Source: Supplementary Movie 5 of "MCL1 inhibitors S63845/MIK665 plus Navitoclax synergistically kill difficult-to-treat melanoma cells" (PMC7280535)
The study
The authors test small molecules that inhibit pro-survival BCL2-family proteins, alone and in pairs, on melanoma cell lines, patient-derived lines and mouse xenografts.

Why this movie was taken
It belongs to the live imaging of lines that relapsed from, or are resistant to, current therapies. MB4667 is a line derived from a patient who relapsed after immunotherapy or targeted therapy (the text does not say clearly which). Here the cells receive S63845 (MCL1 inhibitor) plus A-1331852 (BCLXL inhibitor); the methods give 0.625 µM for these assays. Companion movies show the same line with DMSO vehicle or with S63845 plus ABT-263. Cells were seeded in 96-well plates 24 h before drug addition. Single panel: IncuCyte phase contrast (grey) overlaid with green fluorescence from a caspase 3/7 reagent, added with the drugs, which reports active caspase 3/7. Images every 4 h for 48 h; clock at lower right. Field 1.41 x 1.08 mm; scale bar 400 µm.

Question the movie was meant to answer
Do cell shape, cell coverage and caspase 3/7 signal change over 48 h of this treatment, and if so when?

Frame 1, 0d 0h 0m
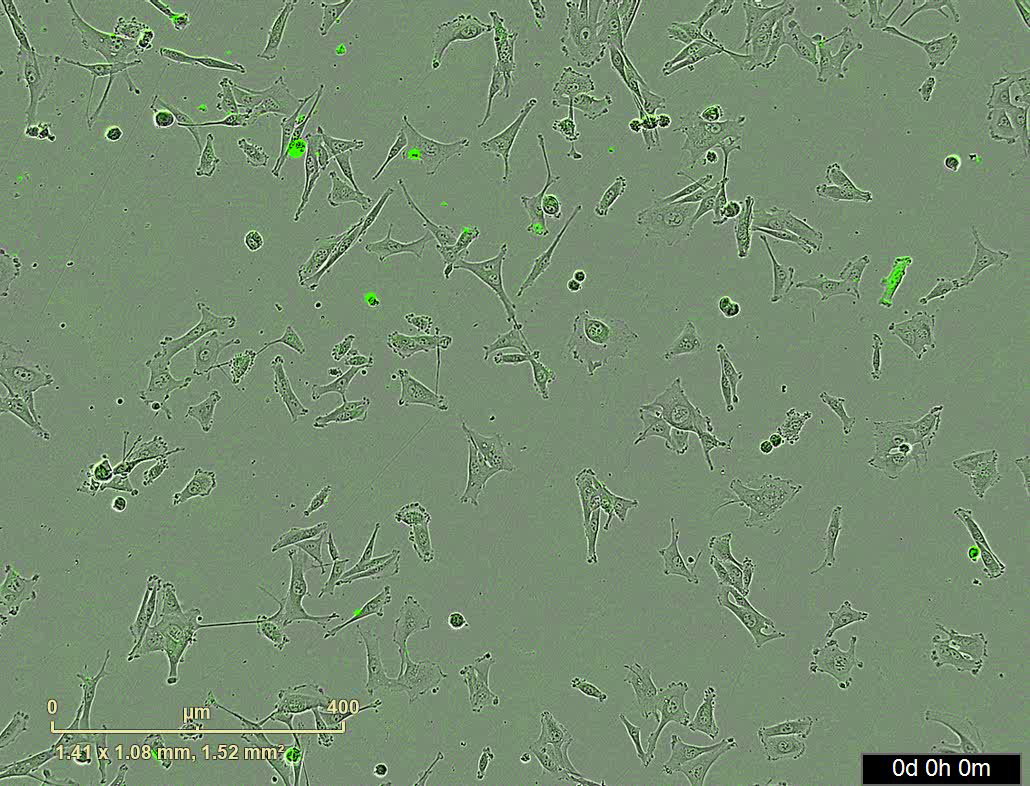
These melanoma cells, a line from a patient who relapsed on therapy, live or die by the balance of BCL2-family proteins on their mitochondria. MCL1 and BCLXL normally restrain BAX and BAK, both directly and by holding BH3-only activators. If that restraint fails, BAX and BAK permeabilise the outer membrane, cytochrome c escapes, and APAF1 and caspase-9 switch on caspases 3 and 7, which the reporter detects. S63845 and A-1331852 block MCL1 and BCLXL together, so one guardian cannot cover for the other; in other melanoma lines neither kind of inhibitor does much alone but the pair kills through BAX and BAK [PMC6482196]. The test is whether these cells depend on the pair.

At this point most cells are alive and attached. They are spread into spindle and polygonal shapes, some with long thin processes, and nuclei are visible in the flatter ones. The culture is sparse, with plenty of bare substrate. The reporter is clearly bright in only a few cells or fragments, some rounded and some still spread, probably the usual background death after plating. Many cells have knobbly margins with small rounded protrusions. Vehicle-treated cells of the same line carry the same knobs, so these are probably ordinary ruffles or blebs of this line rather than a first drug effect.

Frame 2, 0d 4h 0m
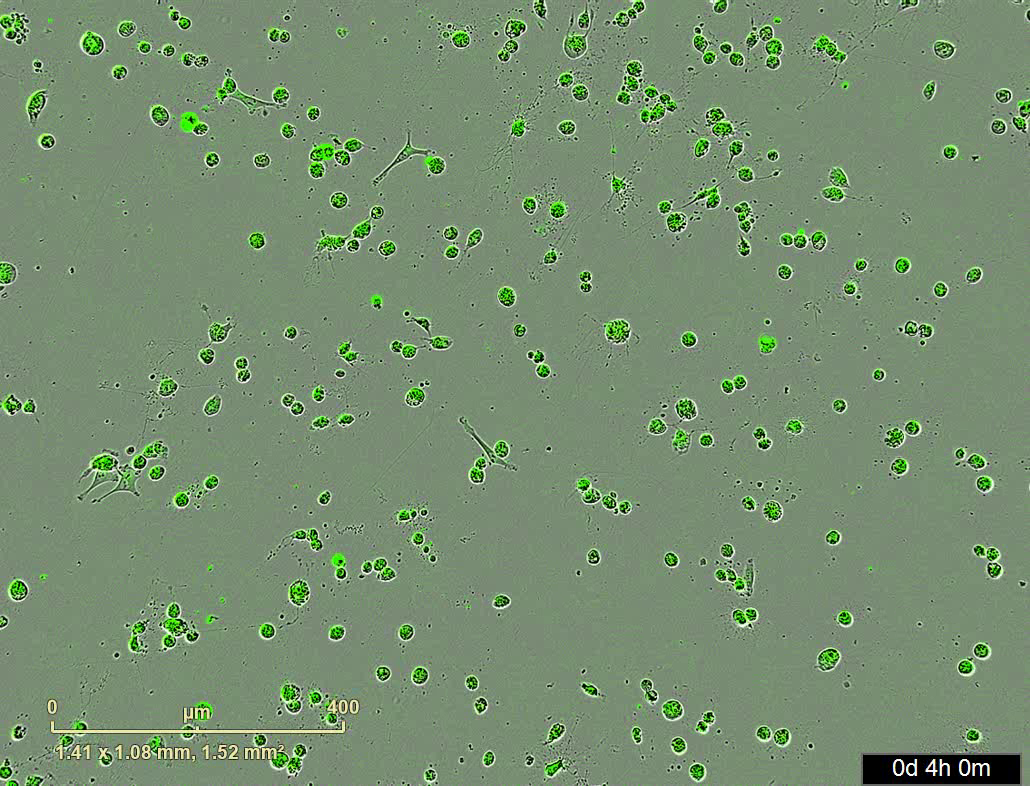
Within four hours nearly the whole population has collapsed in a way that looks like apoptosis, so most of these cells probably depended on MCL1 and BCLXL together. Almost every cell has rounded up, whereas vehicle-treated cells of this line are still spread at 4 h. Such speed and near-synchrony suggest cells already primed for death, with BH3-only activators and BAX/BAK ready to act once the guardians are blocked; outer-membrane permeabilisation itself is not visible here.

The shape change fits executioner caspases cleaving adhesion and cytoskeletal proteins and ROCK1, whose cleaved form drives forceful actomyosin contraction in other apoptotic cells [PMC8087448]. Cell bodies have pulled in, leaving retraction fibres and beaded fragments along their former outlines, and bare substrate has expanded.

Most rounded bodies also carry reporter signal, but that is weaker evidence at this moment: live, spread vehicle cells take up a diffuse signal that sums to nearly the same total over the field, so rounding alone could concentrate it. Caspase 3/7 activity is therefore likely from the shapes, but not proven by brightness, and its order relative to rounding is lost between frames.

A handful of cells remain spread with only weak, diffuse signal, like the vehicle cells; they are perhaps slower to commit or protected by BCL2 or low BAX/BAK.

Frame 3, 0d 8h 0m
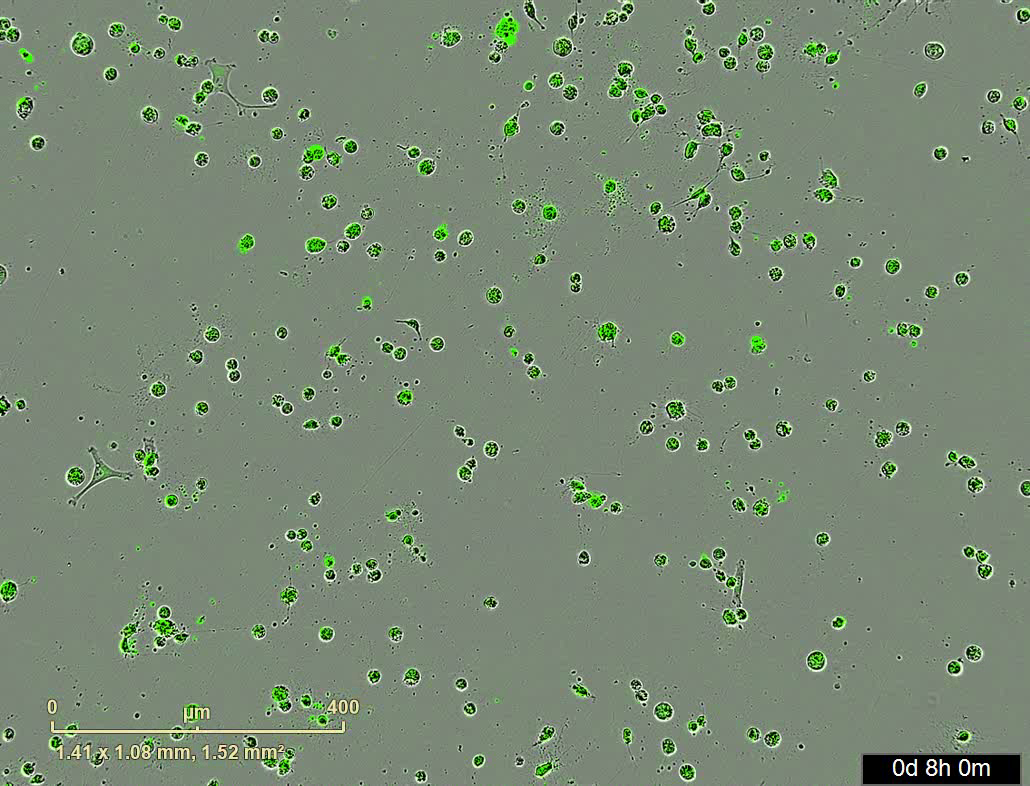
The death programme is moving from execution into breakdown of the corpses, while some of the slower cells now join in. Two cells that were still spread at 4 h are gone as spread cells. A branched one has shrunk to a small, brightly labelled body with a stub of process, so caspases 3/7 have probably fired in it; a spindle one near the centre has left only small, weakly labelled bodies. At least part of that minority was probably delayed rather than resistant. Teardrop-shaped dying cells have also finished rounding, and their retraction fibres have broken into scattered beads, as expected once tension and membrane continuity are lost.

Many rounded cells now look darker and more granular, which probably reflects condensing, fragmenting contents. Their weaker reporter signal says less, because vehicle-treated live cells and the medium dim over the same four hours; uncleaved dye is probably fading everywhere. None visibly respreads. A few bodies instead look blurred and diffusely bright, possibly entering secondary necrosis.

Only a few spread cells with little signal remain. Two branched cells keep their processes, and the one near the upper left has spread a broader lamella since 4 h, so adhesion and cytoskeleton are still working in these cells.

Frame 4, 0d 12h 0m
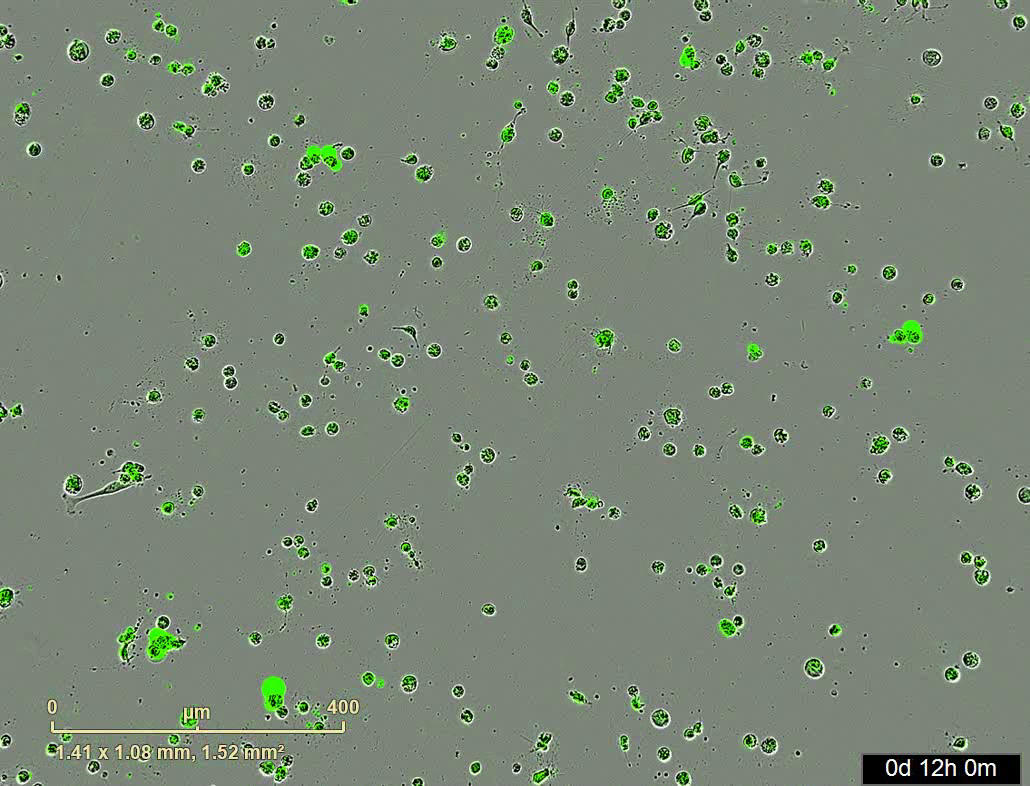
The corpses are now entering secondary necrosis, while the last spread cells continue to drop out. Several bodies that were compact and granular at 8 h have put out large, smooth, featureless balloons filled with bright reporter signal. This fits late loss of volume control: water enters and the membrane lifts off a weakened cortex. Caspase-3 cleavage of gasdermin E can drive this in other cells, but these frames cannot test that. Because this reporter dye binds DNA once cleaved, the filled balloons probably mean that labelled nucleic acid has spread from broken nuclei, rather than a new wave of caspase activation.

One of the two large branched cells is gone, with a rounded, caspase-positive cluster in its place, and the spindle cell in the lower field has also disappeared. The other branched cell still lacks clear signal; it has drawn in one arm and elongated toward neighbouring corpses, so its cytoskeleton still remodels. It is alive, but not yet proven resistant.

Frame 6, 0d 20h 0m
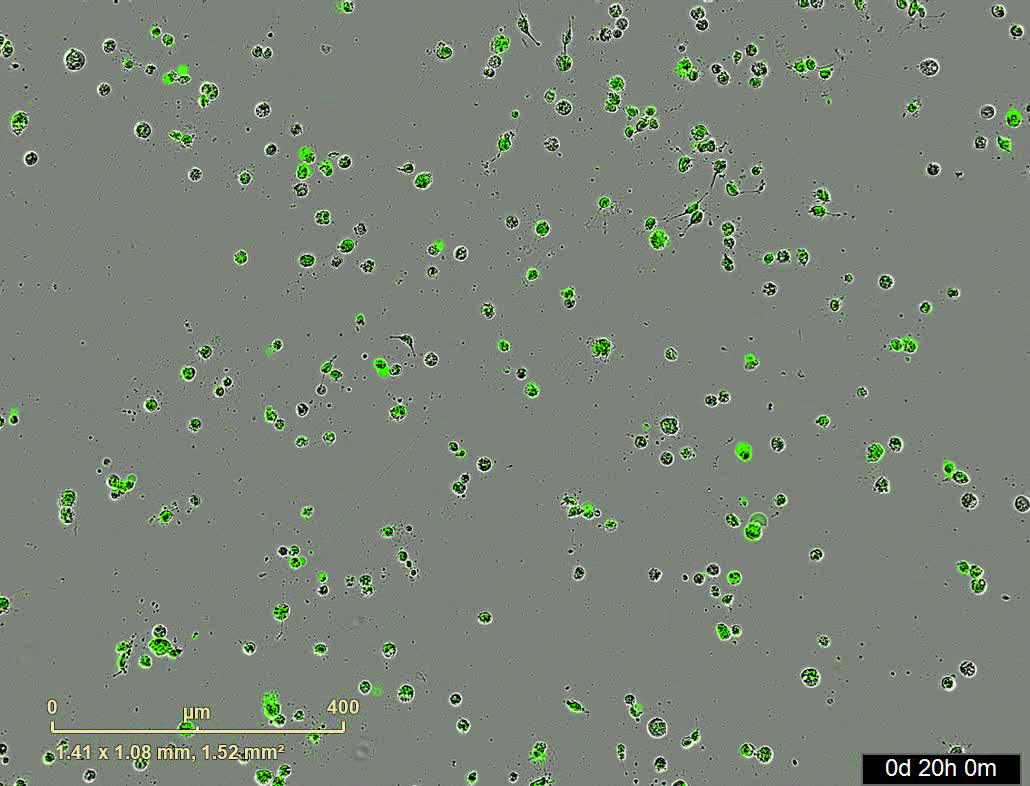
The last clearly remodelling cell has now died, so its survival to 12 h was delay rather than resistance. By 16 h the elongated cell had withdrawn its processes and rounded beside the corpse at one end; at 20 h the paired bodies there carry caspase 3/7 signal. Variation in BH3-protein levels or BAX/BAK readiness could set such delays, but is not measured here.

Secondary necrosis continues corpse by corpse. The large balloons seen at 12 h have mostly collapsed, leaving granular, patchily labelled remnants, while other corpses balloon at 16 h or 20 h. Each balloon therefore seems to last only hours, probably ending in membrane rupture and dispersal of its labelled contents. One pale balloon at 20 h may be partly emptied. New bright patches thus mainly mark late corpse breakdown.

A few spindle-shaped bodies remain near the top and centre, but their outlines barely change over eight hours. Several carry signal, so these are probably dead cells still tethered by their processes; the weakly labelled ones remain uncertain.

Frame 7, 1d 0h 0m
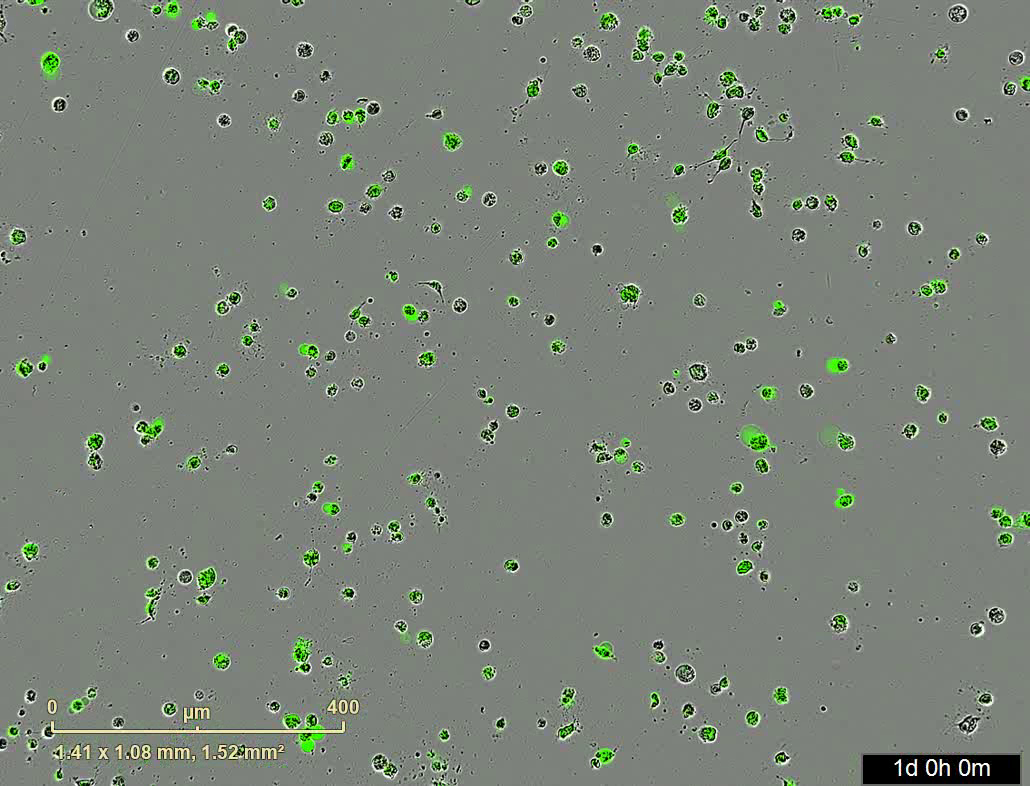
By 24 h the population is still breaking down, with no sign of recovery: no rounded cell has respread and bare substrate dominates. The whole field has shifted together by about 80 µm, which is a stage or plate offset rather than migration.

Once that is allowed for, most corpses keep their positions, but roughly a fifth have moved more than 15 µm relative to the rest, about twice the share in each of the three preceding intervals; some in the lower-left cluster are among them. The timing suggests that whatever shifted the plate also dislodged bodies with little adhesion left.

Secondary necrosis remains staggered. One corpse right of centre that was compact at 20 h now carries bright plumes, and a large plumed corpse nearby is probably the one that had the pale balloon at 20 h, shifted by about 55 µm. An elongated, caspase-positive body in the lower field has swollen too, which supports reading such shapes as tethered corpses. Other balloons have persisted for at least four hours, and pale halos beside some bodies suggest labelled contents leaking out or membranes holding dilute contents.

The weakly labelled spindle body near the centre has again not remodelled, making death without rounding more likely, but not proven.

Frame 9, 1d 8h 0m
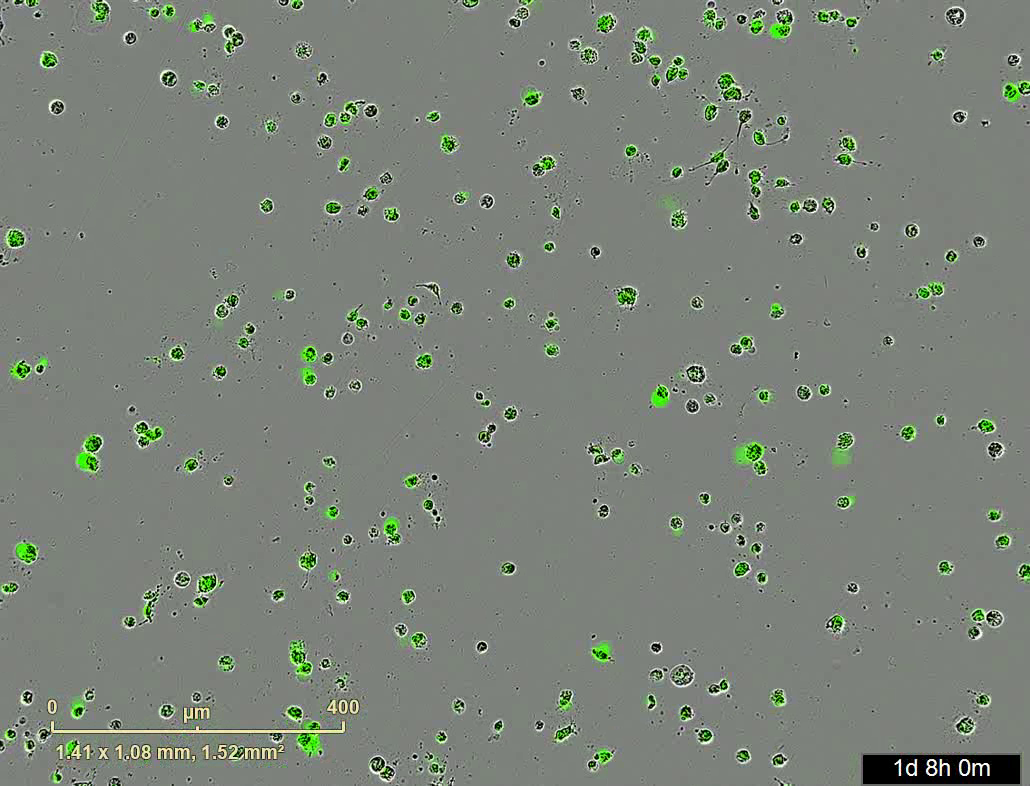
The corpses continue to break down one at a time, and no cell respreads by 32 h. In the upper-left pair of the large balloons right of centre, one corpse keeps a shrinking, paler balloon, while the neighbour touching it put one out at 28 h and had lost it by 32 h. Other balloons are new at 32 h, including one on a corpse in the middle cluster and one on the corpse of the last remodelling cell, which was rounded by 16 h; its membrane held for about another 16 h. Balloon lifetime varies from under 8 h to more than 8 h, probably with how long each membrane holds.

One pale halo called possible leakage at 24 h now reads better as an attached, membrane-bounded balloon: it has lasted 8 h and swung around its corpse, whereas free contents should disperse.

Near the top, a small, weakly labelled body with a short process has become compact and brighter in the same place. It is the remnant of a branched cell that had rounded with strong reporter signal by 8 h, so this is late breakdown of an old corpse and not a late death. The central spindle body remains unchanged in shape, still consistent with death in place.

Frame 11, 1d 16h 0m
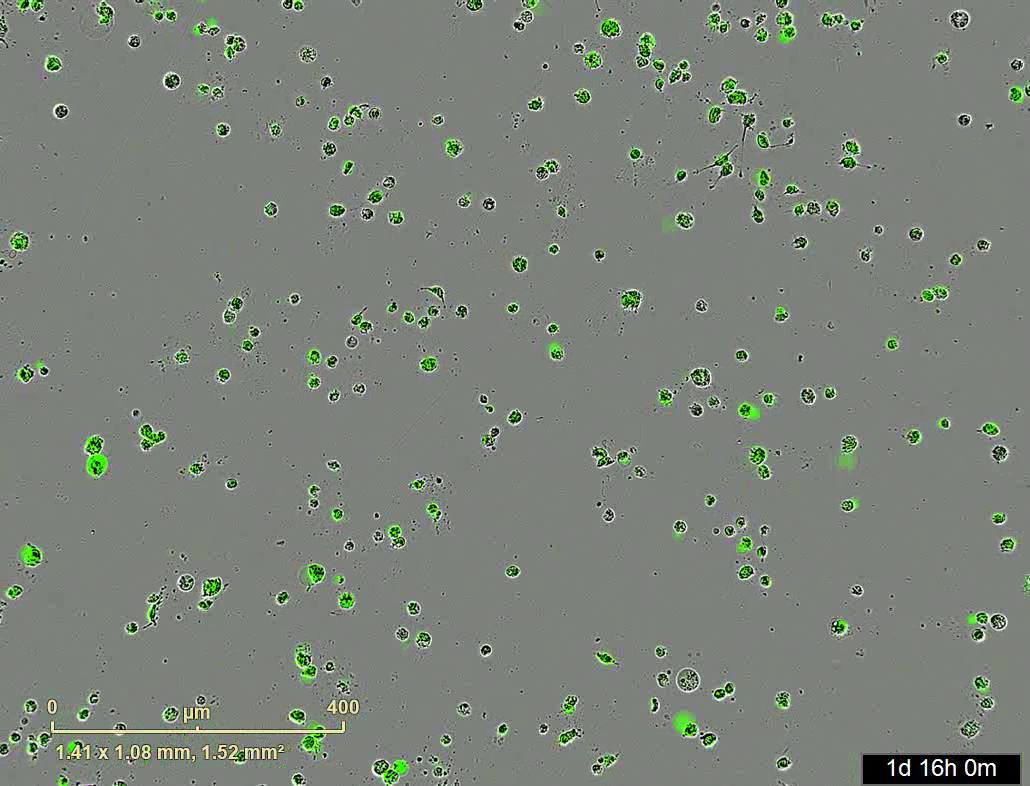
The dead population keeps degrading corpse by corpse through 40 h, with no respreading and no sign of a surviving clone. Right of centre, two corpses that carried bright plumes at 32 h are granular remnants again, and the elongated body in the lower field has lost its plume but kept its tapered outline, so the collapsing membrane was separate from its stiff, probably caspase-cleaved and cross-linked, core. Meanwhile other corpses balloon for the first time, one near the bottom growing from 36 to 40 h.

One member of a compact pair ballooned by 36 h and is absent from its partner's side at 40 h, when a plumed body appears about 80 µm away; it probably detached and drifted.

A few weakly labelled corpses have brightened without ballooning, probably as dye reaches DNA, though focus could contribute. Two pale halos persist, supporting membrane-bounded contents. The spindle bodies near the centre and top still do not remodel, and the central one has itself brightened more than twofold since 32 h while keeping its outline, which strengthens death in place.

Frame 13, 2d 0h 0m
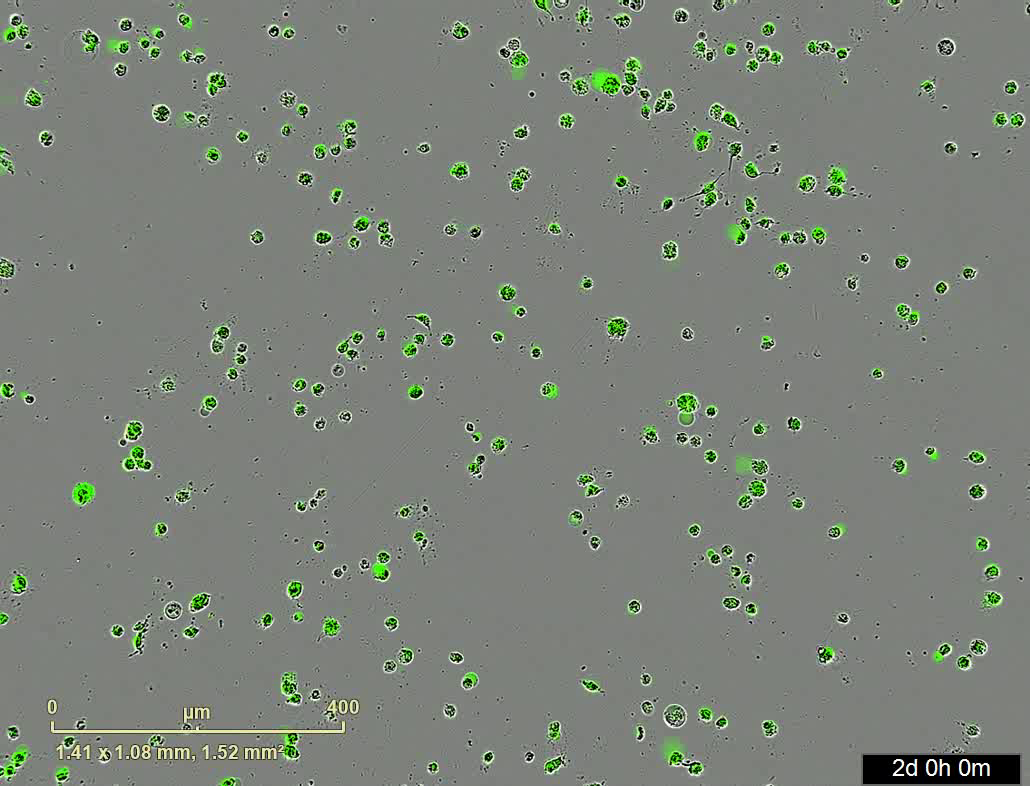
The treatment ends with no visible survivor: at 48 h no cell has respread, while vehicle-treated cells of this line have grown to cover much of their field. The decisive visible change was the rounding within 4 h; later signal mostly tracks decaying corpses, so it is a poor measure of continuing killing. The remaining spindle bodies keep their shapes, and the central one is now as strongly labelled as many rounded corpses, which fits death in place.

Membranes are still failing one by one. Right of centre, a large, weakly labelled corpse had by 48 h gained strong signal and a sharply outlined pale balloon, probably as water entered and dye reached its DNA. The bright balloon near the left edge persists, and a plume near the bottom has paled, perhaps through leakage.

Adhesion is also failing. Between 44 and 48 h the field jumps by about 40 µm, and once that is allowed for about a third of the bodies have moved more than 15 µm relative to the rest, against about a tenth in most intervals, so a plate disturbance probably dislodged loosely held corpses. One that had ballooned by 44 h has left its place; the left balloon has lost its compact partner, and a similar corpse now lies about 90 µm away beside a cluster.

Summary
Melanoma cells stay alive while pro-survival proteins, including MCL1 and BCLXL, restrain BAX and BAK at mitochondria. S63845 and A-1331852 block those two guardians together, and in other melanoma lines that pairing kills through BAX and BAK [PMC6482196]. BAX/BAK pores then release cytochrome c and activate caspases 3 and 7; only the caspase step is reported here. At 0 h most cells were spread and lacked clear signal. By 4 h almost all had rounded and retracted, so the population was probably already primed for death. A spread minority lagged: several were lost by 8 to 12 h, and the last clearly remodelling cell rounded by 16 h and became labelled by 20 h. From 8 h corpses became granular, and from 12 h they entered secondary necrosis one by one, ballooning, collapsing and sometimes detaching through 48 h. No rounded cell respread. A few unchanging spindle bodies remained, most likely cells that died in place.

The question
Yes, all three change. Between 0 and 4 h cells round up and the cell-textured area falls by about 30%; it is halved by 24 h and does not recover by 48 h, while it more than doubles in the vehicle movie. Stragglers are lost by 20 h. Reporter signal also appears by 4 h, but live vehicle cells then take up almost the same total, so at 4 h shape is the firm evidence and brightness is not. The vehicle signal fades afterwards and the treated signal persists, about four to five times higher from 24 h, so caspase-dependent labelling becomes clear over 12 to 24 h; its onset is not resolved. Later signal fluctuates corpse by corpse and does not measure new killing. The 4 h interval hides the order of rounding and caspase activation. The vehicle comparison supports attributing the change to the drugs, and S63845 plus ABT-263 gives the same early collapse, but with one field per condition and no single-drug movie each drug's contribution cannot be separated.

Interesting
First, a few branched and spindle cells outlived the 4 h wave by hours, and some extended or moved their processes meanwhile. They may have less BAX/BAK readiness or more BCL2 (moderately sure of delay, unsure of cause). BH3 profiling, imaging every few minutes with a cytochrome c reporter, and adding venetoclax would test this.

Second, corpses balloon at very different times, from 12 to 48 h, and some balloons last over 8 h; the last remodelling cell ballooned about 16 h after it was first seen rounded. Membrane failure thus seems separately timed from the early collapse (fairly sure). Gasdermin E might start swelling, as in some other cells [PMC5216131], though secondary necrosis can occur without it [PMC12697764], and NINJ1, which swelling activates elsewhere [PMC10657445], might govern rupture (a guess). Knockouts, an impermeant DNA dye and LDH release would test this.

Third, a few spindle bodies never round. The central one formed by contraction within 4 h, already carrying some signal, then held its shape for 40 h and brightened from 36 h. It most likely died early and kept a rigid, perhaps cross-linked, shape, with late dye entry as its membrane failed (fairly sure it is dead, unsure why it stayed elongated). Viability dyes, cleaved-caspase-3 staining, a caspase or transglutaminase inhibitor and drug washout would test this.

